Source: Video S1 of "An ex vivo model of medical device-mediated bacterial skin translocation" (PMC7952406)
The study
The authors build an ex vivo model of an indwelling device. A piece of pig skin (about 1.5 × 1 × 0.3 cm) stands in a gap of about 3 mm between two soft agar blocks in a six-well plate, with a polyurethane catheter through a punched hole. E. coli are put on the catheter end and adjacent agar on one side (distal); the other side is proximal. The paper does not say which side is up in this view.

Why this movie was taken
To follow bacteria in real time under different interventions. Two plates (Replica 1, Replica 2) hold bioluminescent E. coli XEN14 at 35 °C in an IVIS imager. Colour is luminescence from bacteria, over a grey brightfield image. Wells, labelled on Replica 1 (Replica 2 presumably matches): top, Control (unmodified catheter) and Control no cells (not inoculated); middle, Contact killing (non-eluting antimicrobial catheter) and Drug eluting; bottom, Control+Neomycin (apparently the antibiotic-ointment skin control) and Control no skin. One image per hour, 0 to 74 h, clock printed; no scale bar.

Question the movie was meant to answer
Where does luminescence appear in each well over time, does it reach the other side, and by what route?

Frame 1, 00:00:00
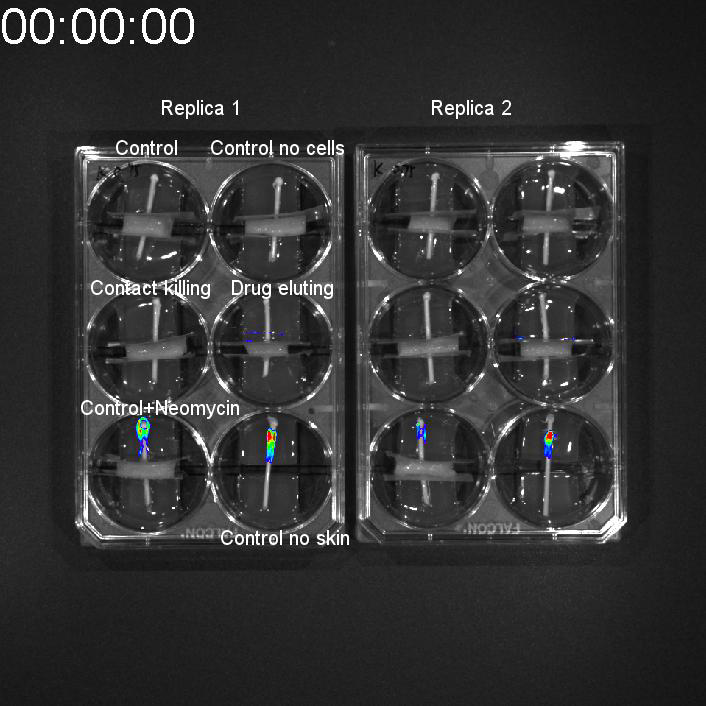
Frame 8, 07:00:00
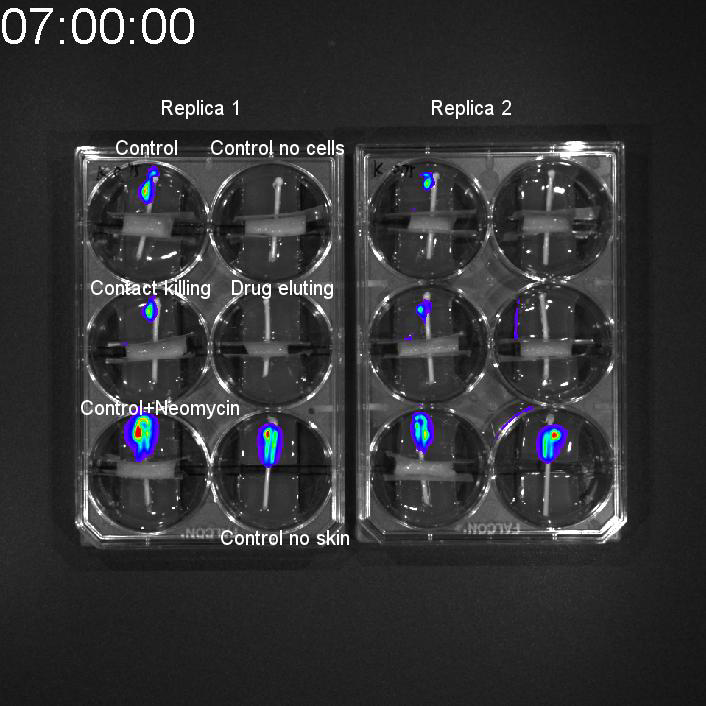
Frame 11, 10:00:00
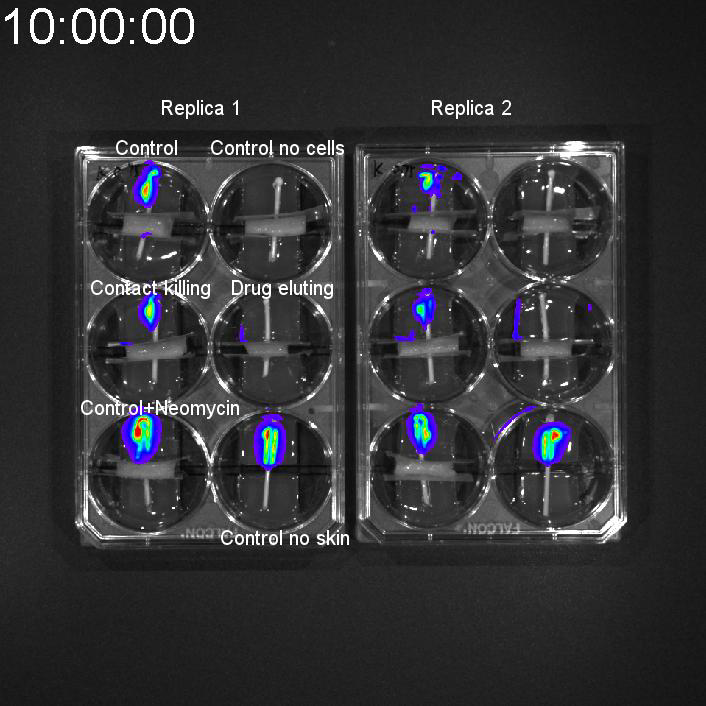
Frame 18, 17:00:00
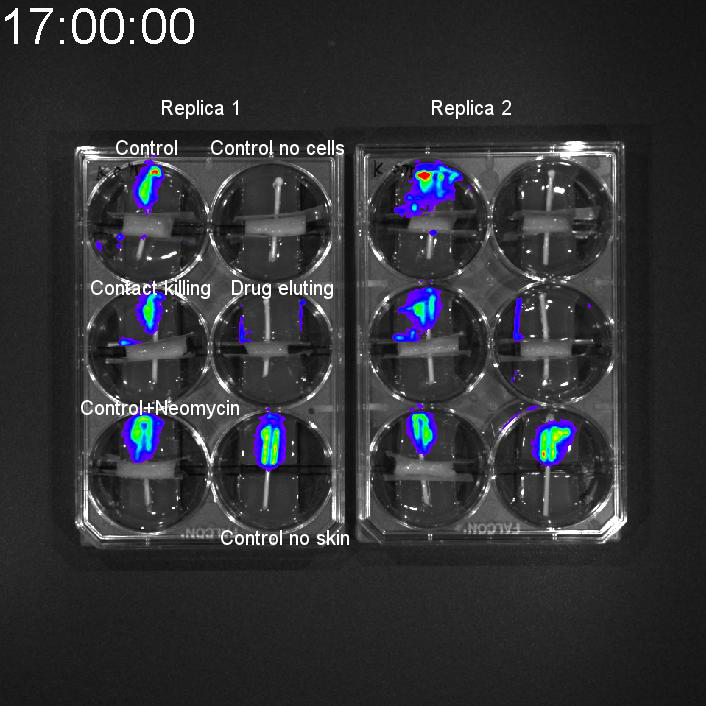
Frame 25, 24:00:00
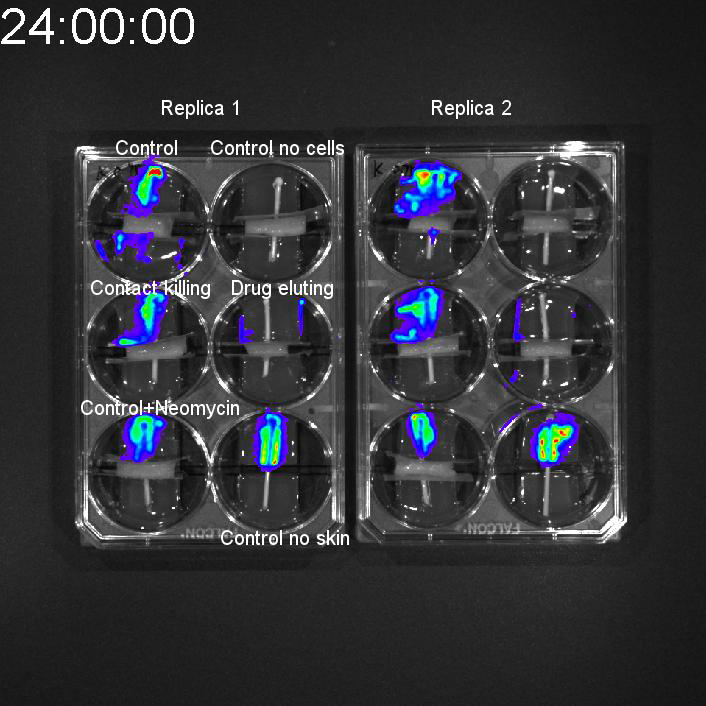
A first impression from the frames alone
Active cells reach the gap but do not cross in 74 h without skin. Seen: dense active populations sit at the gap edge, patches form in the gap by about 44 h, and in Replica 2 one appears at its far side at about 70-71 h, yet the proximal agar and catheter never visibly light up. These wells began with strong signal. Inference: the bare catheter fails as a bridge, and skin, usually viewed as the barrier, may supply the wet film or nutrients that make crossing possible. The late far-side patch could be a fluid droplet carrying cells.

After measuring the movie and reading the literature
Bacteria stall at gap without skin bridge
In both wells without pig skin, glowing E. coli packed the gap edge and small glowing patches formed inside the gap, but the far side never clearly lit up in 74 hours; the paper already reports this failure to cross without skin as a main result.

Two tests this claim needs could not be run: culture of the proximal agar, and a moist inert filler in place of skin. What follows is therefore about visible signal, and the cause stays inferred.

The question is whether E. coli can use a bare catheter to cross an open gap between two agar blocks. In 2 of 2 no-skin wells the bacteria grow as bright rails along the catheter and stop at the edge of the distal agar. Proximal agar shows 0 coloured pixels in Replica 1 and at most 8 in Replica 2. The same count finds both skin-containing controls lighting up at 9-10 h and reaching 3203 and 537 pixels.

Some results go against a clean negative. At a looser threshold Replica 2 has up to 10 proximal pixels in 15 frames, while no-cells wells have none. The display hides anything below about 5-7% of its maximum, and the Replica 2 skin control itself filled slowly. Trace or late arrival in Replica 2 is possible; established growth is not seen.

The gap is not dark. A smooth early cap, perhaps bloom, becomes separate spots from about 39-43 h in both wells. In Replica 2 one spot shifts to the far side of the gap and doubles between 70 and 71 h, while the distal signal falls. That gain is 17 times the usual step there and the largest in the scanned field at that hour. A similar-looking merger in Replica 1 is not exceptional: other steps and another well changed as much. The Replica 2 event fits a drop moving or merging, but redirected light cannot be excluded and brightfield shows no drop.

The paper already makes the main point. Its abstract says skin shortened migration from more than 96 h to 12 h. Fig. 3 plots no proximal signal without skin. The discussion says bacteria did not traverse the roughly 3 mm gap under the humidity used, and that skin appeared to promote migration. Fig. 4 shows the Replica 1 gap patch at 72 h without comment.

A wet film from skin is the likeliest cause (65%), since dispersal is known to stop when water films disconnect, but nutrients or attachment could contribute. Skin alone is not enough: without a catheter it was not crossed.

I commit to an already reported result. What is left is one clear rearrangement in one of two wells, probably liquid in the set-up rather than bacterial behaviour.

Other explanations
1. Skin supplies nutrients or attachment sites rather than wetness. For: the authors say skin appeared to promote migration and discuss necrotic skin as nutrient rich; Fig. 5A shows skin around the catheter colonised. Against: nutrient agar lies on both sides of the gap. About 25%, and may act together with wetness.

2. Gap patches are scattered or reflected light. For: a coloured rim arc in the same R2 well appears and fades and looks like reflection; a moving drop could redirect light. Against: late patches peak at 0.50-0.61 of the colour range, the arc at 0.15-0.17; the R2 jump comes without a distal rise. About 25-30% for late patches, higher for the early cap.

3. Few or late cells did reach the proximal side below the floor. For: floor of 5-7%, R2 trace pixels with none in no-cells wells, and a slow R2 skin control. Against: no visible colonies or fluorescence to 96 h in the paper. About 10-15% for R2, under 5% for R1.

4. Autoscaling or smoothing makes the changes. Explains the widening at frames 58-61 in many wells and may contribute to the R1 brightening. Unlikely for the R2 relocation, which stands alone at its step.

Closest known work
Nearest: PMC7952406, the source (opened). Same claim, longer follow-up, another strain. Left as new: only the gap patches and the one clear relocation.
PMC4725831 (opened, passages): flagellar dispersal practically ceases when water films become thin and disconnected. Same principle; differs in porous ceramic, micrometre scale, mainly a Pseudomonas.
PMC8076497 (opened, passages): review; confinement in surface droplets limits dispersal. General only.
PMC11353059 (opened, passages): E. coli travelled a control catheter in an agar channel in 24-48 h; no gap, the converse case.
PMC9476585 (abstract only): liquid films on printed devices support bacterial dispersal.
Sabbuba et al. is cited in the source; not opened.

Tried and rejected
- First proximal control boxes fell on the Contact-killing wells; replaced in a check.
- No-cells boxes in a check gave a few coloured px, probably from overlap with the Drug-eluting well; correct boxes gave 0 at three thresholds.
- Two equal jumps as evidence for drops: rejected after; only R2 is exceptional.
- Brightfield change at the jumps: nothing distinctive; uninformative.
- Frame 58-61 expansion as growth: rejected, many wells widen together.
- Fig. S1 could not be viewed.

